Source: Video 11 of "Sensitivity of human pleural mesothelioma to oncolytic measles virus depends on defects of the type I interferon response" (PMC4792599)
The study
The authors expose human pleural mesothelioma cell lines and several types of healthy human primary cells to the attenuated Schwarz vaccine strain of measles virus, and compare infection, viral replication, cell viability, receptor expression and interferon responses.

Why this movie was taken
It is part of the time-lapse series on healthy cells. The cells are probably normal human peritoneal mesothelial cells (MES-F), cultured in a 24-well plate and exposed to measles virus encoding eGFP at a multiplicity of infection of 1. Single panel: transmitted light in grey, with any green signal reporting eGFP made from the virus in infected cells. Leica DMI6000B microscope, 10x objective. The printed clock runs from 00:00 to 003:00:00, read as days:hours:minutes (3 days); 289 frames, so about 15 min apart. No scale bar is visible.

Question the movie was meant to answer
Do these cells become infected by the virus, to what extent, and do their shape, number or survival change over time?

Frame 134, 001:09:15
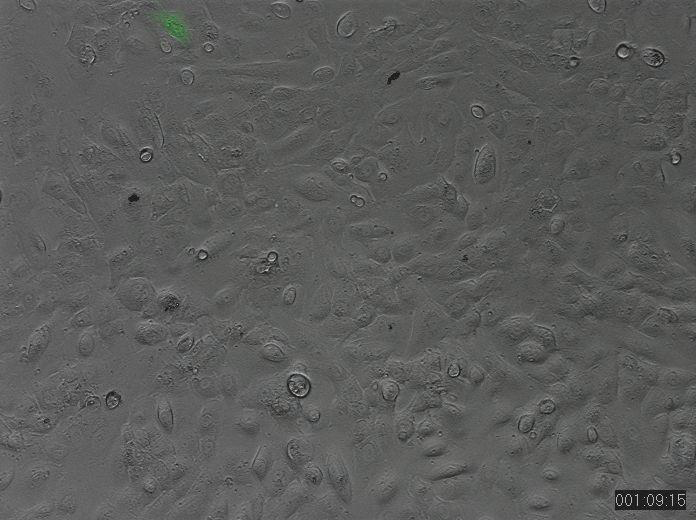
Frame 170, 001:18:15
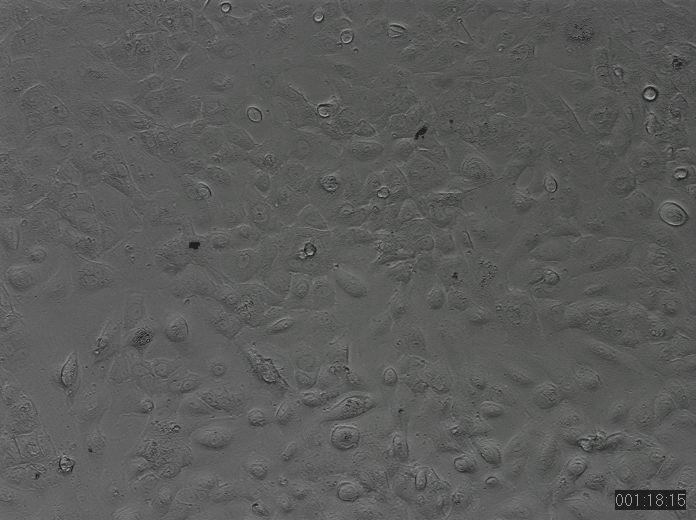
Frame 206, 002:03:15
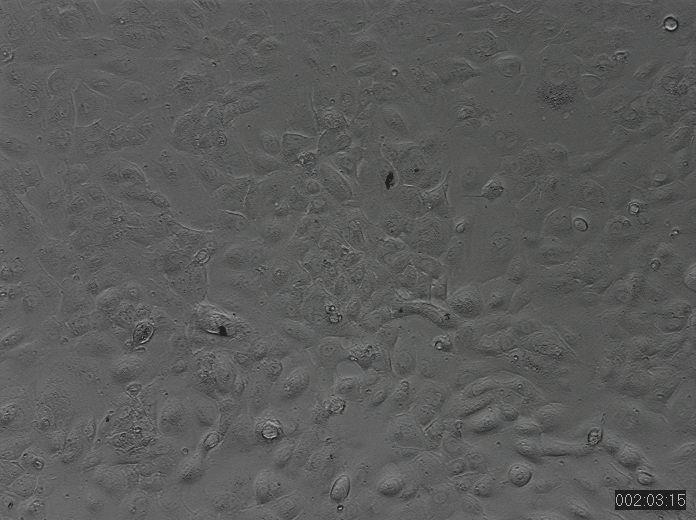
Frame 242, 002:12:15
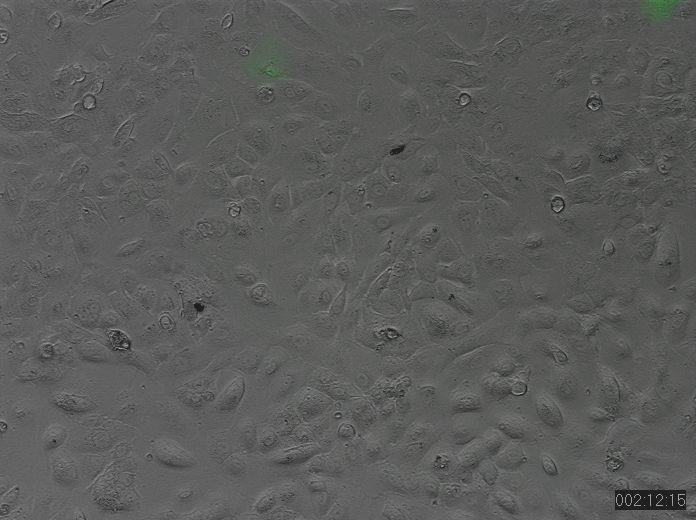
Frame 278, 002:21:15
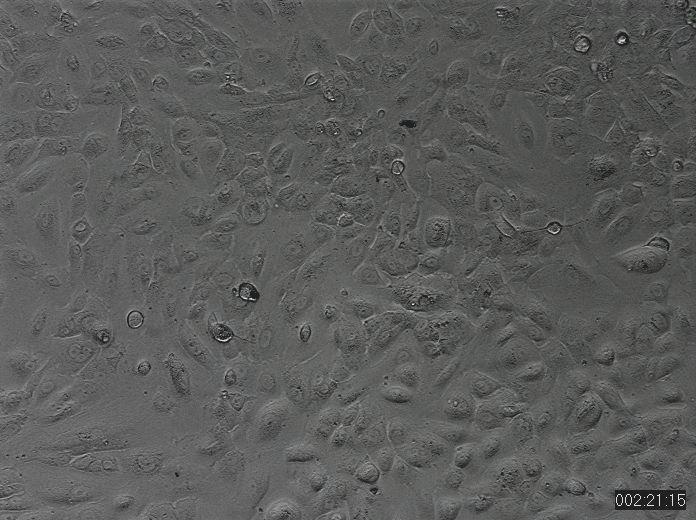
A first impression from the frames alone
Infected cells end in an abrupt, lytic-looking loss of eGFP while the body stays in place. Seen: three separate cells express eGFP, round up, stay bright for roughly 1.5 to 3.5 h as compact bodies, then lose nearly all signal within one or two 15-min frames (frames 153-154, 268-269, 273-275). A lumpy, unlabelled body remains at each spot. Known: soluble eGFP leaks when the plasma membrane ruptures. Inference: a repeated sequence of contraction, delay and rupture, closer to lytic death (pyroptosis, necroptosis or secondary necrosis) than to slow shutdown or detachment. In a culture judged by bulk viability, such rare lytic events would be invisible.

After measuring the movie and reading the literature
Infected cells shrink, then suddenly lose their green
Three of the four cells that made the measles virus's green protein could be followed to the end, and all three shrank into compact bodies and, about half an hour to four hours later, lost all their green within 15 to 30 minutes, which fits a dying cell whose outer membrane fails, although no membrane test was made.

What could not be tested comes first: no dye, caspase reporter, inhibitor or uninfected movie of these cells is available, so the cause of death is inferred.

Four cells in this three-day field, probably normal mesothelial cells, make eGFP from measles vaccine virus. Three can be followed to the end, and all three end alike. A faint, flat cell contracts into a small bright body, then goes dark: 27.6 thousand units to zero between frames 153 and 154; 14.0k, 6.7k, zero at 267-269; 22.5k, 2.2k, zero at 273-275. The delays are about 3.75, 0.5-0.75 and 1.75 h. Granular remnants are plain for two cells and only partly visible for the one at the edge.

Imaging faults are a poor explanation. Transmitted light stays sharp, no frame repeats, and the third cell stays bright in the frames in which the second goes dark. Not everything is tidy. The third cell's total, which includes shed fragments, falls by a fifth before its step; its fragment fades over several frames. The fourth cell, on the border, seems to lose and regain green at 250-251, probably by moving across the edge, and is not counted.

Sudden escape of soluble eGFP through a failed membrane is the likely cause. The first reader's leaning to pyroptosis or necroptosis is less well supported than its third option, secondary necrosis: the cells contract, and one clearly sheds green fragments, before the loss, and no ballooning is seen. At 15 min per frame a brief swelling could be missed, so this stays a preference.

The ending is not special to these cells. Compact green bodies turn into dark granular remnants twice in the movie matched by order to Meso150 and once in that matched to Meso31. Two other tumour movies were not checked frame by frame, and the bronchial movie has no green cell.

The paper says of this movie only that infection is very limited without syncytia. Figure 2 and Supplemental Figure 1 are bulk or field averages; supplement page 3 was not viewed. Pyroptosis, apoptosis and necrosis after measles vaccine virus are reported in tumour cells, and late membrane failure after apoptosis is established. What is left is the order and timing in three cells: a new instance of a known ending.

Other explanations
1. Primary lytic death (pyroptosis or necroptosis), about 25%: sudden loss fits; contraction and shedding first, and no ballooning seen at 15-min steps, speak against it. Caspase-3/GSDME rupture after apoptosis cannot be told from passive secondary necrosis here.
2. eGFP quenched or degraded inside an intact or engulfed corpse, about 10%: a remnant would also stay; full loss within 15-30 min makes it less likely, but engulfment was not tested.
3. Focus, detachment, acquisition gap or scaling, about 5%: for cell 2 a bright neighbour and a remnant in the same frames exclude a frame-wide fault; for cell 3 the remnant is in focus and green does not return; cell 1 is least secure. Cell 4's return of green at 251 is a caution, but it lies on the image border.
4. Bleaching or translation shut-off: would slope; not supported by the steps.

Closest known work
Nearest opened: PMC10195838 (passages): rMV-Hu191 measles vaccine strain gives caspase-3/GSDME pyroptosis with LDH release in oesophageal cancer cells; same, lytic death after a measles vaccine virus; differs, tumour cells, large bubbles, bulk assays.
PMC4116530 (opened, passages): MV-Edm gives necrosis with HMGB1 release in lung cancer cells; differs, tumour cells, bulk timing.
PMC4599253 (opened, two or three passages): MV-Edm triggers apoptosis and caspase-3 in tumour cells.
PMC8720079 (opened, passages): membrane permeabilisation and dextran efflux in apoptosis-driven secondary necrosis; no virus.
Abstracts only: PMC6288192 (apoptotic disassembly and later lysis), PMC8384213 and PMC11998495 (infected airway epithelium shed, not mainly dying), PMC5609906 (MV-Edm in mesothelioma).
Left as new: only the single-cell order and timing in three probable normal mesothelial cells.

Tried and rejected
Focus loss, duplicate frames and frame-wide scaling as causes. Cell 4 as another case: at the border, with green absent at 250 and back at 251. Automatic search: 2, 8, 7, 5 and 0 candidates in main, s004, s005, s006 and s010; it missed cell 1 by its edge rule and called a moving cell in s005 a loss, so its counts are not rates, and its 0 in crowded s010 is neither support nor refutation. Rising green background in s005, s006 and s010 as released eGFP: ambiguous with out-of-focus light. Literature searches of limited depth (7) found no matching single-cell report.

